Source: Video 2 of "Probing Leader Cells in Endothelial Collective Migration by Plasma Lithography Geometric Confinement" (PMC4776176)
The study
The authors grow human umbilical vein endothelial cells (HUVEC) on polystyrene whose surface has been patterned by plasma treatment, so that cells adhere mainly within a defined shape. A PDMS blocker keeps part of the pattern free of cells; lifting it off, without scratching the cells, starts the assay. They use pattern shape to study leader cells, which they define as edge cells with a large free perimeter due to lamellipodia.

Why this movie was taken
It shows the converging pattern, a trapezoid that narrows in the direction of the cell-free region; other movies cover other shapes. Untreated, unlabelled cells, single panel, grey-level transmitted-light (phase contrast) time-lapse. The monolayer starts at the bottom and the cell-free region is above it. The pattern outline is not drawn. 114 frames; no clock is printed and the frame interval is not stated (the paper gives 16 h as the experiment duration). Scale bar 150 µm.

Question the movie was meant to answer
How do the edge of the monolayer and the cells behind it behave over time when the available area narrows ahead of them?

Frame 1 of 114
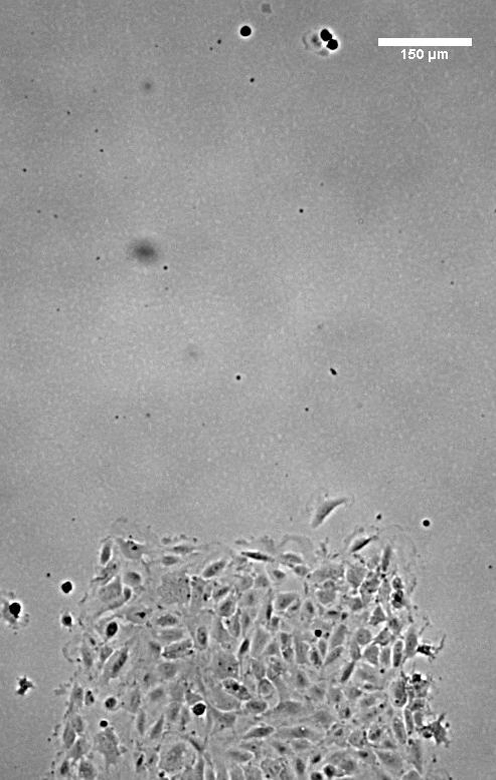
HUVECs line blood vessels as a single sheet, and when space opens beside them they move in to re-cover it while staying joined, largely through VE-cadherin junctions coupled to actin. In other endothelial work, a cell with a free border extends a Rac- and Arp2/3-driven lamellipodium, grips the substrate through integrins and pulls on its neighbours, while cells within the sheet extend smaller Arp2/3-driven lamellipodia at their junctions, where new VE-cadherin contacts form (PMC5738342). Here lifting the blocker frees the border without wounding, so the cells should be responding mainly to open space. The narrowing adhesive area tests whether edge cells can keep enough free perimeter to act as leaders as the flanks close in.

The sheet is at or near its starting state: tightly packed, polygonal to spindle-shaped cells meet a fairly straight front, and the flanks already lean inward, consistent with confinement. Many front cells still lie parallel to the border, not yet pointing outward, but some, especially near one shoulder, have spread thin, faint lamellipodia into the gap, so protrusion has begun. One crescent-shaped cell sits alone ahead of the front; whether it detached from the sheet or was stranded there cannot be told. The dark, rounded bodies beyond the flanks have not spread, probably because adhesion is weak there; whether they are living or dead cannot be told yet.

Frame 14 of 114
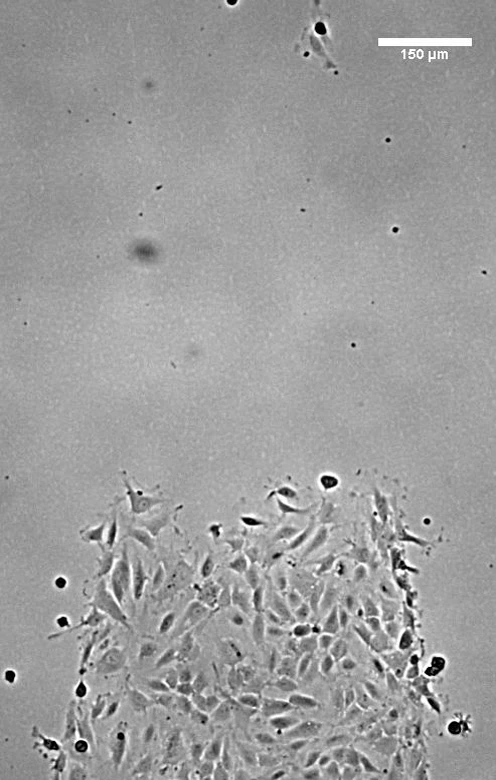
The sheet has gone from starting to protrude to migrating, and the advance is uneven. Cells at both shoulders have moved tens of micrometres into the gap while the border between them lags, leaving a notch. Many front cells that lay along the border now point outward, with spiky or fan-shaped leading edges, so they have probably polarised their actin machinery toward free space. Shoulder cells have open border on two sides, which may favour leader behaviour. Gaps between front cells suggest they are pulling forward faster than followers fill in.

Proliferation is already adding cells behind the front: one follower deep in the sheet and another a few rows behind the border round up, split and flatten again within a few frames.

Confinement is visible on one flank: cells there spread lamellipodia outward, then pulled back into a compact, straight margin, probably because adhesions beyond the pattern do not hold.

The lone cell fanned out a lamellipodium ahead of the front, then abruptly rounded up; mitotic rounding or loss of adhesion would both fit. Far ahead, another cell has spread and elongated, so the substrate there does support adhesion.

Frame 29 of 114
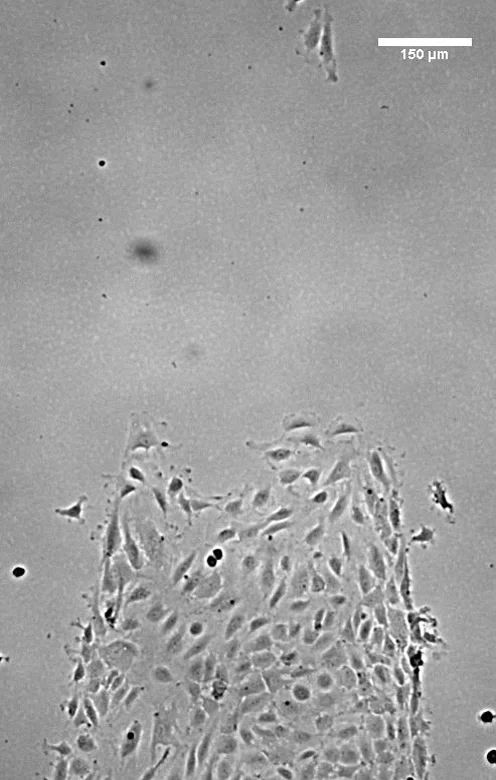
The sheet keeps advancing, with proliferation feeding its edge as well as migration. The rounded cell ahead of the front was in mitosis: it split into two daughters that quickly flattened again. The two crescent-shaped cells with broad lamellipodia now leading that shoulder are probably those daughters. A cell several rows behind the notch also rounds up and splits, so division is not restricted to leaders.

Both shoulders have gained roughly 90 µm, while the notch between them has advanced less and persists, bridged at its base by cells stretched sideways. Followers near the front are more widely spaced and flatter, suggesting that spreading under pull from ahead contributes to the advance alongside new cells.

Along the flanks, cells line up with a sharp margin. A few that reached past it have lost contact with the sheet and sit as contracted, spiky cells, consistent with adhesion too weak to support a stable lamellipodium. Confinement therefore seems to leave productive free perimeter mainly at the front.

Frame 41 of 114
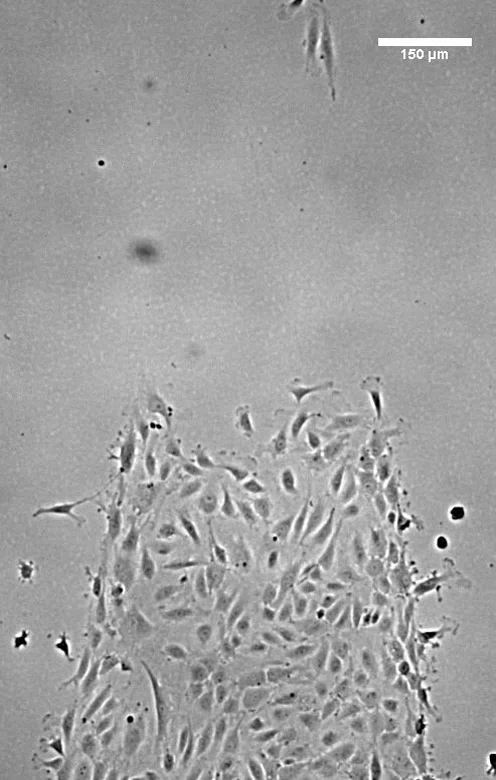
The front is now advancing along its whole width: the shoulders gain about 50 to 60 µm and the base of the notch roughly as much or slightly more, so the lag between them has stopped growing. A cell in the notch beside one shoulder rounds up, divides and respreads, adding cells where the sheet was behind. At least two followers also divide deep behind the front.

Leadership is unstable. The crescent-shaped leaders lengthen and turn, one into a forked shape, another pointing outward with a small fan at its tip, and a cell now stands alone in the notch, having probably come loose from that leading group. Followers behind this shoulder become spindle-shaped and roughly aligned with the advance, consistent with tension transmitted through junctions, though self-propulsion would also fit.

Two spiky cells off one flank have rounded up, but an outlier beyond the other has stretched, its long process reaching the margin. Adhesion there is therefore weak and variable, not absent.

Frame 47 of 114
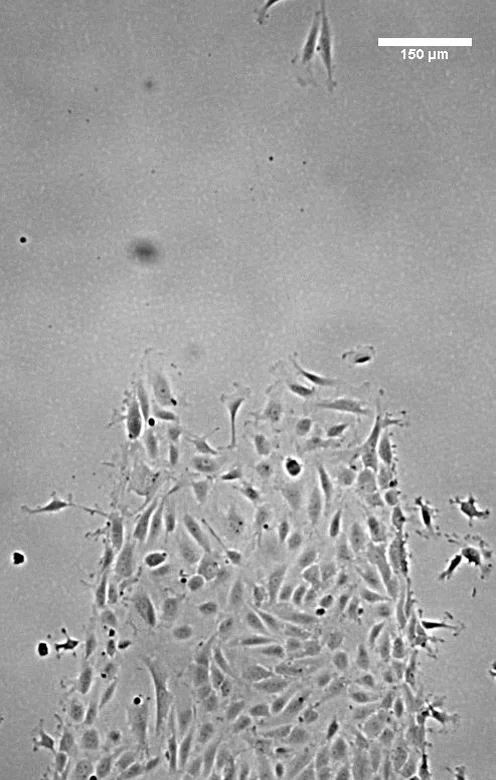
The sheet keeps advancing, but its most forward leader has outrun its neighbours. The narrow cell at one shoulder moved roughly 60 µm outward and broke contact, ending as a compact crescent with its own lamellipodium. Behind it, a shoulder cell lengthened outward and branched at its tip, so leadership appears to pass to the next cell with open border. The loose notch cell turned outward behind a small fan; its long tail now reaches the following border, so probably the sheet is catching up and could reconnect with it.

Among the followers, a cell behind the notch gradually condensed and rounded, probably entering mitosis; another deeper cell looks to be starting the same, though neither has divided yet.

Along the flanks, another cell reached out and separated. The rounded pair beyond that margin re-extended spiky processes while cells off the opposite flank rounded up, so at least some of these rounded bodies are living cells that grip weakly and reversibly.

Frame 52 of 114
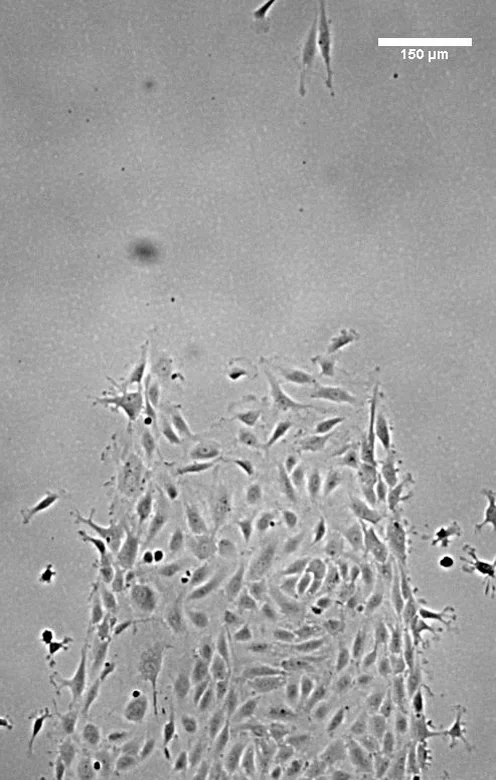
The sheet is now filling in from behind more than it is extending its tips: cells at the base of the notch advance roughly 30 to 40 µm while both shoulders gain little, so the front is evening out. Division feeds this. The rounded cell behind the notch splits and its daughters are flattened among neighbours two frames later, probably as integrin adhesions re-form; the deeper cell also divides, its daughters still round.

The loose notch cell did not reconnect as I suggested. Its tail thinned and retracted, and the freed body moved ahead, turned and refanned, as expected when rear adhesions release. The detached leader at the other shoulder turned outward, and a follower now nearly or actually touches it, so separation may be temporary.

At that shoulder's margin, the branched cell lost its outward arm and became a thin spindle along the edge, whereas a compact cell on the opposite flank spread spikes beyond it. The outlier's long process has also withdrawn, again suggesting weak adhesion outside.

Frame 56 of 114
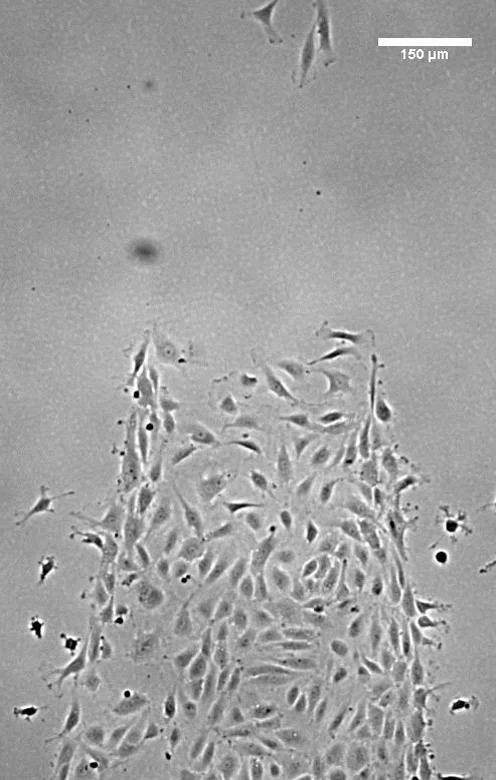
The notch keeps closing from behind: cells at its base advance about 25 to 30 µm, while the shoulder leaders gain roughly 10 to 20 µm. The loose notch cell stalls and drops back slightly with its fan redirected, so a follower closes to within a few tens of micrometres of it. The detached leader stays near its follower but spreads sideways, with lamellipodia at both ends. It is probably splitting its traction rather than pulling forward.

Confinement sharpens the flank below the other shoulder. A branched cell withdraws its outward arms and compacts against the margin, and a broad, ragged cell behind it narrows into a spindle along the edge. Probably adhesions outside fail while those inside hold, so contraction turns the cells parallel to the border. On the opposite margin, the thin edge cell extends about 30 µm forward.

The deep daughter cells have flattened by the next frame, and no new division is evident. One outlier re-extends a process toward the sheet while another rounds up.

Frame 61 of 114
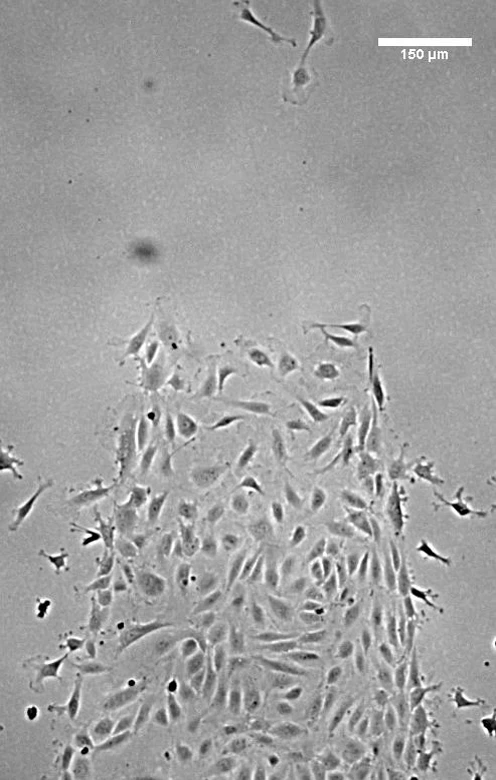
The sheet now advances mainly by exchanging leaders. In the notch, the loose cell curls and loses its forward fan, and a follower draws level beside it; whether they have rebuilt a junction is unclear. Two neighbouring cells pass it and become the most advanced there, one gaining over 40 µm and the other about 10 µm, so leading seems to depend on current free border and polarity rather than a fixed identity.

One shoulder gains roughly 40 µm as its tip cells broaden, but a gap opens in the margin behind them because the flattened flank cells hardly follow. Traction from leaders is evidently not passed on equally. At the other shoulder, the tip of the thin edge cell advances only about 10 µm as its body shortens, while a bulkier cell beside it elongates and slides about 30 µm along the margin. The follower stays close to the sideways-spread leader.

Far ahead, an isolated cell spreads a round fan and moves about 30 µm toward the sheet, trailing a process to its neighbour. One rounded outlier re-elongates while another rounds up. No clear division occurs.

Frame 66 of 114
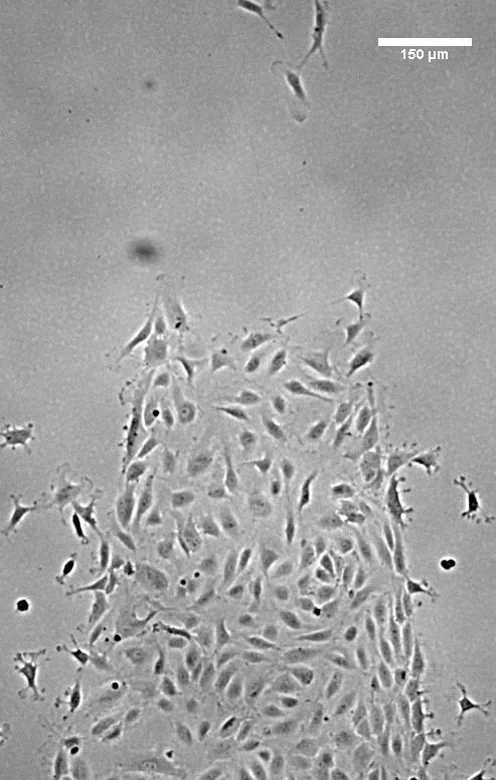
The sideways-spread leader settles its tug-of-war: one end wins. Its body shifts into the fan nearest the margin while the losing end is drawn into a long, thin tail, which finally lets go, perhaps leaving a fragment behind. The cell then points outward, advancing about 50 µm, with a short rear process touching or nearly touching its follower. This supports the split-traction reading: progress resumed once a single front dominated, probably with Rac at the front and Rho-driven contraction at the rear. Behind it, the bulkier margin cell slides up past the thin edge cell, leaves the margin and closes up behind the follower, while the thin cell's narrow tip collapses backward into a beaded strand.

The other shoulder gains about 20 to 35 µm. Below it, a flank cell narrows and a lamellipodium reaches up the margin, so the gap I described there is being partly refilled. Notch cells advance roughly 25 µm. No clear division is visible.

One flank cell moves outward off the sheet, while an outlier opposite stays rounded. The isolated cell ahead lets go of its neighbour and now has fans at both ends.

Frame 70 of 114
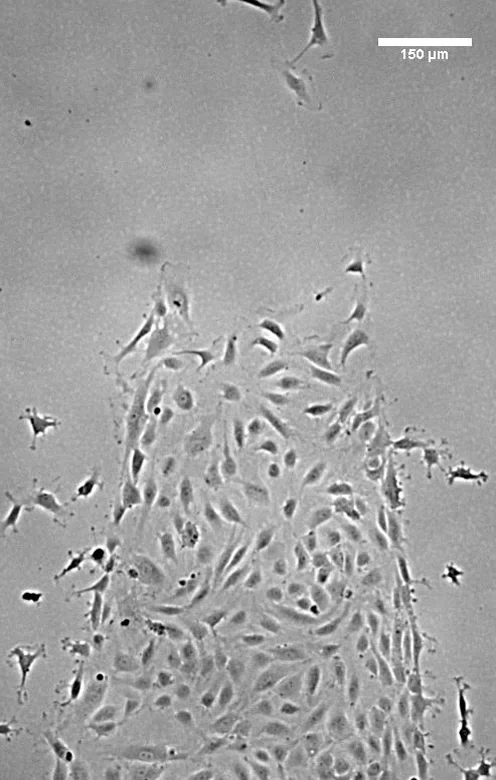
The front is advancing in all three places, with the notch now driven by newly broadened leaders. Its two foremost cells turn from compact bodies into stacked crescents, and the first gains about 40 µm behind a wide, thin lamellipodium, the form expected when one Rac-driven front dominates. At one shoulder, the repolarised leader advances about 50 µm while its follower gains roughly 30 µm, leaving only a thin process between them; pull may still pass along it, but the gap is widening. The other shoulder gains about 20 µm, and the flank cell below it stretches forward along the margin, refilling more of the gap.

A small, thin body in the notch lengthens toward the leading shoulder, then shortens to a speck there. It may be the suspected tail fragment, moving without a nucleus, though a small cell is possible.

No clear division occurs. One follower shrinks and turns granular, perhaps dying. Outliers on both flanks move toward the sheet, and the rounded pair respreads spikes.

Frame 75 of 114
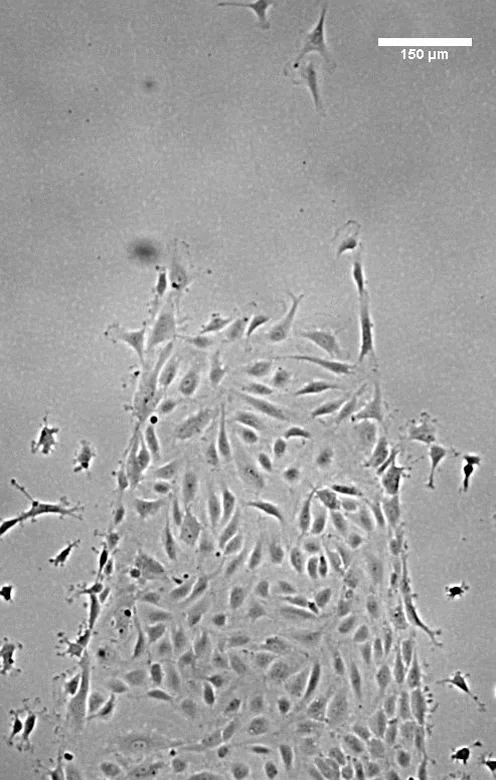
The sheet is closing ranks behind its leaders. At one shoulder the foremost cell opens a large fan and advances about 45 µm, but its follower gains nearly 60 µm. With the next cell stretching behind, they form a spindle-shaped file along the margin. The widening gap I noted has therefore closed; whether junctions re-formed cannot be seen. The suspected fragment joined this leader by a thin strand and then vanished into it, so it was probably a tethered, retracting tail.

Between the shoulders, several followers gain roughly 30 to 40 µm and draw level, flattening the notch. Its foremost cell mainly turns outward behind a new fan. Cells behind the file lengthen sideways toward it, consistent with pull through neighbours, though active crawling also fits. The other shoulder gains about 35 µm.

The granular follower evidently respread, which argues against my suggestion that it was dying; a transient blebbing contraction is likelier. One close pair may be new daughters, but I see no clear split. A flank cell stretches out beyond the margin.

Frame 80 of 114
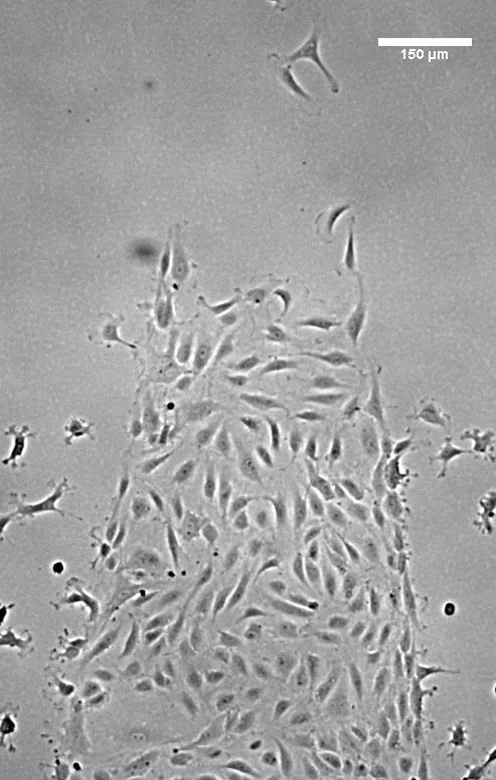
The front keeps moving while its leaders repolarise or hand over. Between the shoulders, the cell that pointed outward withdraws its long process and stalls; a neighbouring crescent-shaped cell passes it behind a broad lamellipodium, and this stretch gains about 40 µm. At one shoulder the foremost cell advances roughly 30 µm but swings its fan toward the midline, perhaps because adhesion ends at the converging margin, though spontaneous turning also fits. Its follower gains about 40 µm and draws alongside, while the next cell lags. The other shoulder gains about 25 µm, led by two cells abreast.

Alignment differs with depth: rows just behind the front stay stretched sideways, while several deeper followers turn parallel to the advance. Tension may therefore run across the front and lengthwise behind it.

A flank cell below the paired leaders contracts, then fans outward, trailing its tail toward the sheet. On the opposite flank, the stretched cell retracts while one behind it extends. Outliers round up on both sides. No clear division occurs.

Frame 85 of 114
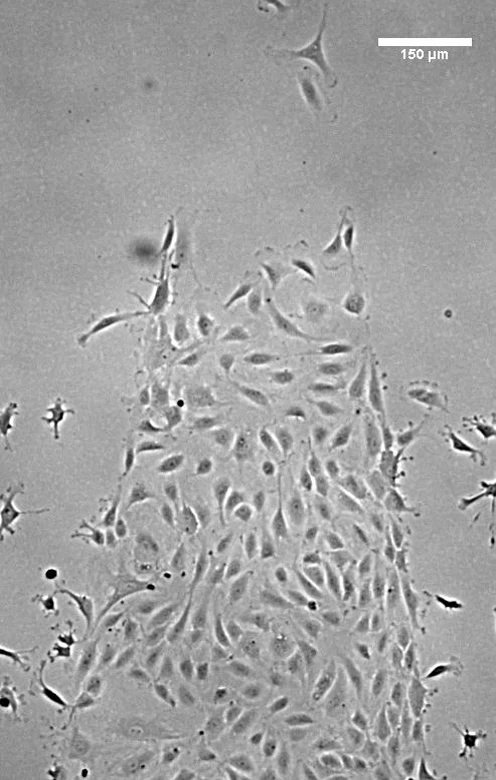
The front is levelling as its middle catches up and leadership changes hands again. At one shoulder, the leader that had swung its fan toward the midline loses it, contracts and drops back about 30 µm, while the follower gains a similar distance and draws level or slightly ahead. Turning therefore cost this cell its lead, probably because its protrusion collapsed before new adhesions could hold. The third cell in the file advances, then abruptly shortens from a spindle to a compact body; early mitotic rounding or tail release would both fit.

Between the shoulders, crescent-shaped leaders with broad lamellipodia gain roughly 50 µm, shrinking the notch to a shallow dip. Cells behind them flatten or turn from sideways to oblique, and one deeper follower sends a long process forward, consistent with pull or active crawling. The other shoulder gains about 25 to 40 µm; its flank cell stretches outward but stays apparently tethered to the margin. On the opposite flank, one cell detaches, while a rounded outlier re-elongates. No clear division occurs.

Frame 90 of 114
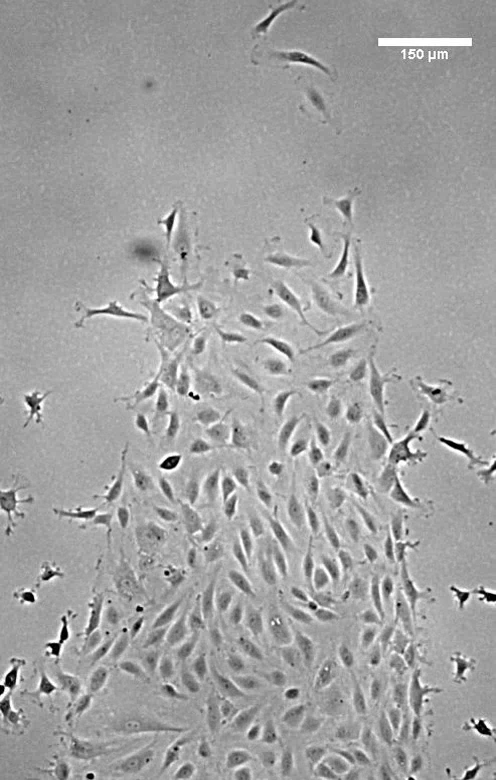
The sheet keeps advancing, but its leaders separate as they do so. At the shoulder with the file along the margin, one of the two level cells pulls ahead by roughly 40 to 50 µm, contracts to a compact body and then spreads sideways in front. The other drops back slightly and becomes a spindle. The third cell re-elongates at once without dividing, so its earlier shortening was probably tail release, not mitosis.

In the middle, one crescent-shaped leader moves about 50 µm toward that shoulder while its neighbour stretches sideways. The opposite shoulder nearly stalls, gaining under 20 µm: the connection between its tip cell and the follower breaks, both contract, and the follower sends a process toward the midline. Adhesion or traction may be limiting there.

Behind the stalled shoulder, a spindle-shaped follower abruptly condenses and stays dense for several frames without yet splitting; entry into mitosis with incomplete rounding, or a contraction with partial detachment, would both fit. Flank cells still reach outward without moving the margin. The isolated cell ahead turns sideways.

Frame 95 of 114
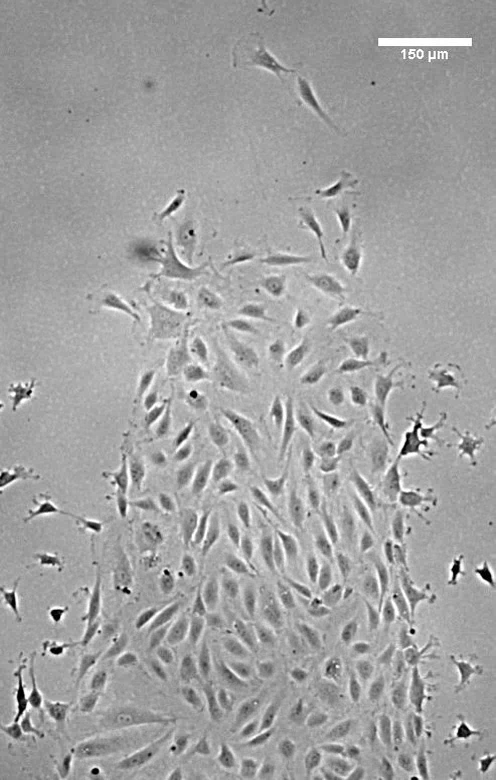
Division is again adding cells behind the front. The condensed follower behind the stalled shoulder was in mitosis: one frame later it had split into two round daughters, which began flattening almost at once and are now spindle-shaped to compact among their neighbours, probably as their integrin adhesions rebuild.

That shoulder has resumed moving. Its tip cell gains about 30 µm but stays separate, while the follower broadens into a triangle and advances by a similar amount. One of its arms points toward two sideways-stretched middle cells that have scarcely advanced, forming a nearly continuous row along the front. Those middle cells are probably pulling along the border rather than forward.

At the opposite shoulder, the foremost cell gains about 35 µm, but a spindle behind it gains about 60 µm and closes up.

Confinement again clears one flank: outstretched cells retract to a straighter margin or move off alone, consistent with weak outside adhesion. The rounded pair beyond the other flank rounds fully, then re-elongates.

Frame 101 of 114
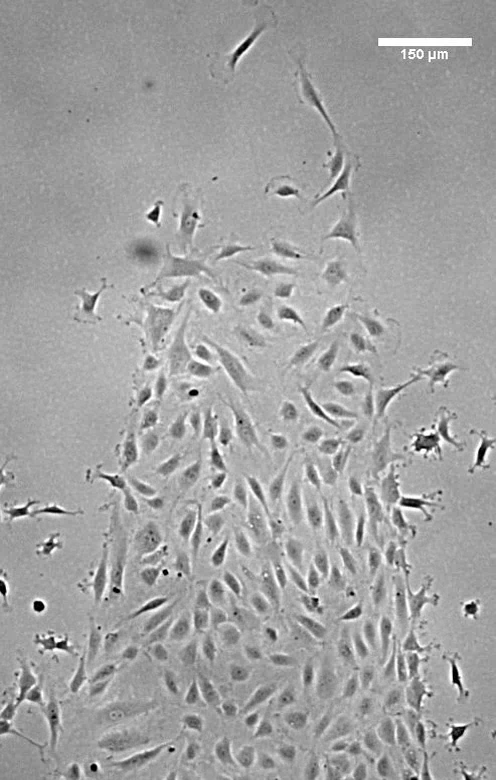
The shoulder with the file along the margin has nearly joined the isolated cells ahead. Its front cell gains about 40 µm and its follower about 55 µm, until they lie stacked; their tip now touches or nearly touches the tail of an isolated spindle that barely moved, so the sheet closed the gap. Whether VE-cadherin junctions form there cannot be seen. A third cell leaves the file toward the midline, contracts briefly, then opens a crescent-shaped lamellipodium, about 65 µm on, consistent with loss of one front and Rac-driven formation of another.

The opposite shoulder falters: its separated tip cell rounds up, drops back slightly and shifts outward, while the neighbour elongates behind a fan and takes the lead. The sideways-stretched middle cells still gain little.

A flank cell below the advancing shoulder reaches an outlier with a long arm, and one on the other flank moves outward, without shifting the margins. No clear division occurs, so migration and spreading probably account for most of this gain.

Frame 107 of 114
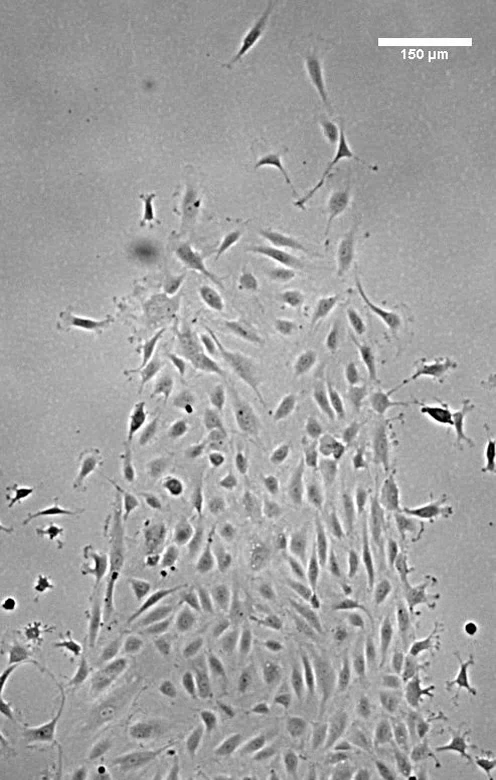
The leading file keeps moving by making and breaking contacts. The isolated spindle ahead drops its tail from the file's tip and shifts outward about 25 µm, so that contact was transient, although the tip cell gains about 50 µm and has nearly caught up again. Just behind it, one cell's body moves outward about 50 µm while its rear stays put, stretching into a long tail that probably stays anchored by integrin adhesions; the two cells behind gain roughly 50 and 30 µm. The cell that left the file turns its fan outward, trailing a tail toward that anchor point.

Below them, a flank cell trades its outward fan for a spindle reaching forward along the margin, consistent with weak adhesion outside favouring a front inside. The arm to the outlier thins as its owner compacts back into the margin, whereas an opposite flank cell moves off alone.

The middle and the other shoulder gain only about 20 µm. Two followers have rounded, perhaps entering mitosis, but neither has divided.

